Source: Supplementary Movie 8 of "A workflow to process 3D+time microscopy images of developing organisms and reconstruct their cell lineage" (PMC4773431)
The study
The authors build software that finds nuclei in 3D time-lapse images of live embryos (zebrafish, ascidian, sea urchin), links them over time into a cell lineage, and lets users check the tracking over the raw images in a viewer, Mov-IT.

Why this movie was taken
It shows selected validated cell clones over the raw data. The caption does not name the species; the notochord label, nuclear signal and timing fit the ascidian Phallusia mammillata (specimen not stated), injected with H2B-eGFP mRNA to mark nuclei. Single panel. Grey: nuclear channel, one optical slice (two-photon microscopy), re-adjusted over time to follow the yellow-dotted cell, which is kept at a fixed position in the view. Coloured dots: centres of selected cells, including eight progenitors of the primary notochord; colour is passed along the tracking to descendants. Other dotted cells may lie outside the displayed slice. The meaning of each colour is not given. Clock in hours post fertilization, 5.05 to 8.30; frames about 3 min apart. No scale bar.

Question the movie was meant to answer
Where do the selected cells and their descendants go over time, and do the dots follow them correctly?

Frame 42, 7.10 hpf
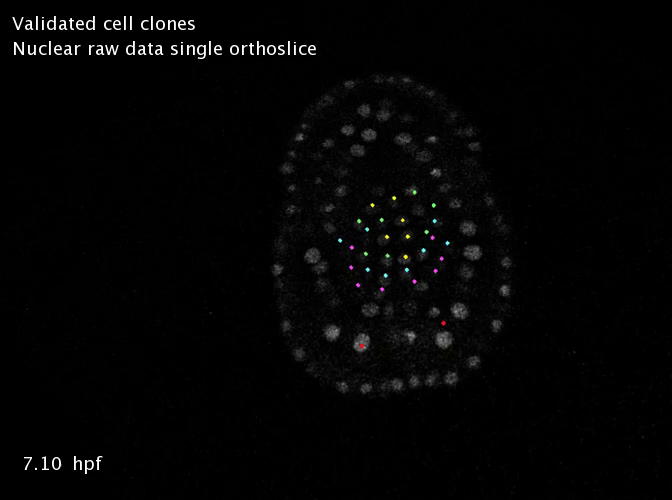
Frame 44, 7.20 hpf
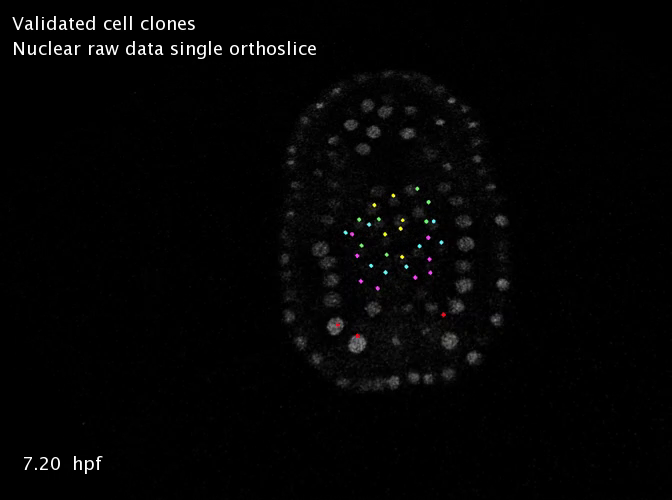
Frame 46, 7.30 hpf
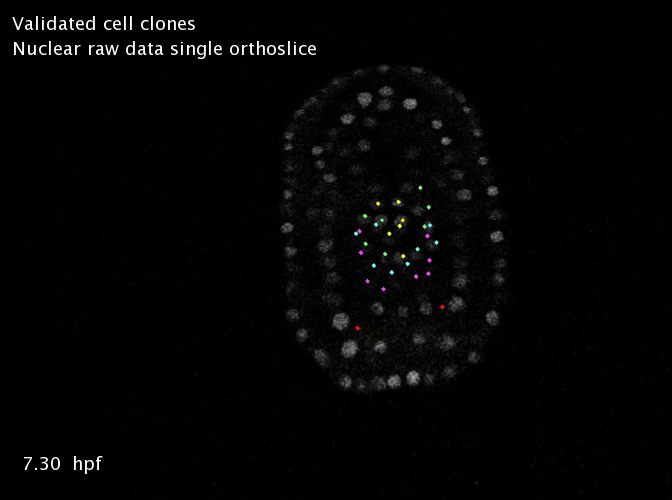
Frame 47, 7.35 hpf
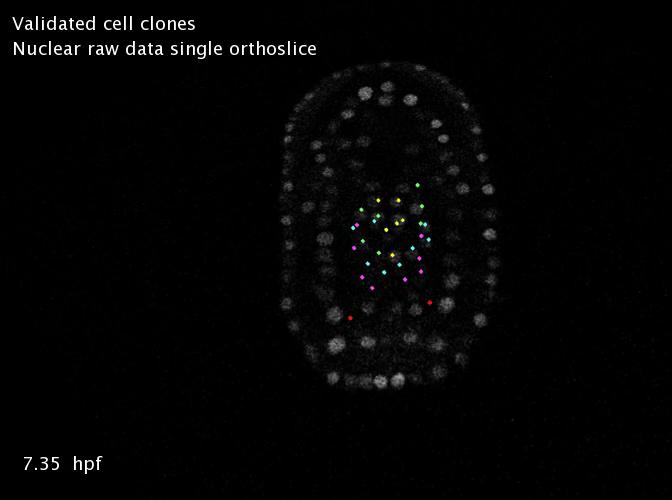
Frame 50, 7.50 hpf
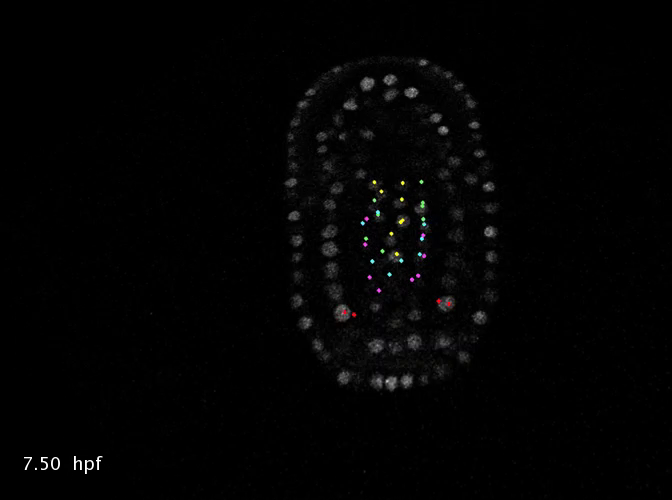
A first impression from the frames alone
The two flanks of the notochord order their clones differently: two repeated blocks on one side, one graded series on the other. Seen: at 8.05, 8.10 and 8.20 hpf the lagging flank reads front to back almost as green-green, cyan-cyan, magenta-magenta, then the same sequence again, with a small cyan/magenta overlap at the rear at some times. The leading flank reads four greens, two cyans, then mixed magenta and cyan. At 8.10-8.20 the largest axial gap inside each four-cell colour group is about twice as big on the lagging flank in all three colours (roughly a third of clone length, against about a fifth). At 7.10 the green gaps were closer to equal; the lagging side's gap then grew with the clone while the other hardly changed. Inference: on the lagging flank the two rows made by the first division may stay as separate front and rear blocks, while on the leading flank they interleave. The usual picture is a mirror-symmetric lineage followed by intercalation, which does not by itself predict this. Sides are inferred from colour symmetry, and a single projected view could exaggerate the difference if the rows differ in depth between sides. The notes report conserved average order but miss this left-right difference.

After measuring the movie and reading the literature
Notochord cell rows interleave differently on two sides
In one sea-squirt embryo, notochord cells on one flank kept two rows as nearly separate front and rear blocks, while on the other flank the same two rows partly mixed as the rod narrowed.

Two tests this claim needs could not be run: depth coordinates and a second clone-coloured embryo. Everything below is one embryo in projection.

The ascidian notochord starts as an arc of progenitors that divide twice and squeeze into one file. Here each colour marks progenitors on both sides, so the flanks can be compared. Every colour gives eight dots, four per flank, and I followed sides from frame 42 to 66.

The observation holds. At 8.05 hpf the view-left flank reads green-green, cyan-cyan, magenta-magenta, then green-green and cyan with magenta again. The view-right flank reads four greens, two cyans, then magenta and cyan alternating. By eye, the left blocks correspond to the outer and inner rows of the first clone division. From 7.40 hpf on, row separation and the largest gap inside a colour are larger on the left in 57 of 57 colour-by-frame comparisons each, repeated looks at the same 24 cells. At frame 61 none of 36 outer/inner pairs is out of order on the left and ten are on the right. Ten is below the eighteen expected from random mixing, but not significantly (P=0.12), so 'graded series' overstates the right side.

Rotating the axis by 20 degrees, or swapping two midline cyan cells, does not remove the difference. Flank lengths are similar. At frame 53, 12 of 12 right and 10 of 12 left dots have nuclear signal in one slice, arguing against a large depth effect. Against this, the two low cells are both in the left front row, later frames score worse (8 of 12 and 6 of 12 left at frames 55 and 57), and the measure lacked a negative control.

Before frame 48 the evidence is mixed: magenta gaps are larger on the right in three of six frames. At the 16-cell stage green and cyan rows are usually further apart on the left, magenta in only 6 of 13 frames. So the difference emerges mainly as the clone lengthens; its cause is untested. The right inner green and cyan divided about three frames earlier, with no test of a link.

The source passages, Figs 2 and 6 and the supplement text examined do not report it. The likeliest meaning is ordinary. Intercalation is biased neighbour exchange (PMC4892338), so flanks with the same lineage need not end in the same order. The published P. mammillata lineage is called symmetrical (PMC4690324), which concerns descent, not final order. This is a measured individual difference; the 3D lineage of a second embryo, Pm2, is where to test it.

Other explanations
1) Projection artefact, rows at different depth on the two sides: about 15%. Test needed: z positions, not available. Partial test: at frame 53, 12 of 12 right dots and 10 of 12 left dots have nuclear signal near them in the one displayed slice (ring 7.6 or more, background 5), so both rows on both sides lie close to one plane. Against my reading: the two low left dots are both front-row cells (cyan 5.6, magenta 3.4); at frame 55 only 8 of 12 left and 10 of 12 right pass, at frame 57 6 of 12 left. The measure takes the best of several offsets, can pick up neighbours, and had no negative control.

2) Tail bending stretches one flank: about 3%. Against: flank lengths about 120 px left, 130 px right at frame 61, and the difference is present by frame 48.

3) Tracking or side-assignment error: about 4%. Against: eight dots per colour; robust to swapping the ambiguous cyans; authors state the data set was validated as a gold standard. For: occluded right greens and by-eye mothers.

4) Reproducible handedness, or a consequence of the earlier right inner-row division: about 6%. Not tested; anatomical left and right cannot be fixed here.

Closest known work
Nearest opened: PMC4690324 (passages), P. mammillata cell lineage, described as highly symmetrical left-right, notochord cells traced to tadpole in Additional file 5 (not opened). Same species and lineage; the passages read do not report final order or row interleaving by side.

PMC4892338 (passages): review of Ciona notochord intercalation as biased neighbour exchange of 40 cells into single file. Same process; no left-versus-right clone order in the passages read.

PMC2966392 (passages): orientation of last notochord divisions and intercalation in Ciona; no clone order in the passages read. PMC5006582 (passages): fibronectin in intercalation; not about order.

Left as new: a side-by-side clone order within one embryo.

From memory only, not found in searches, not opened: Carlson, Reeves and Veeman, Dev Biol 2015, 'Stochasticity and stereotypy in the Ciona notochord', which as I recall found final order lineage-biased but partly stochastic. If so, this is an expected instance. A lead, not a test.

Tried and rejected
Automatic backward tracking through both division rounds: tangled at merges, so mothers were read by eye. Axis choice as cause: rejected by +/-20 degree rotation. Misassigned midline cyans: rejected. Flank length or bending: rejected as main cause. Second view of depth from s13: one colour and crowded, not usable. A seed in 16-cell-stage spacing: mixed by colour (magenta 6 of 13 frames), so dropped as a claim. Colours as independent replicates: rejected.

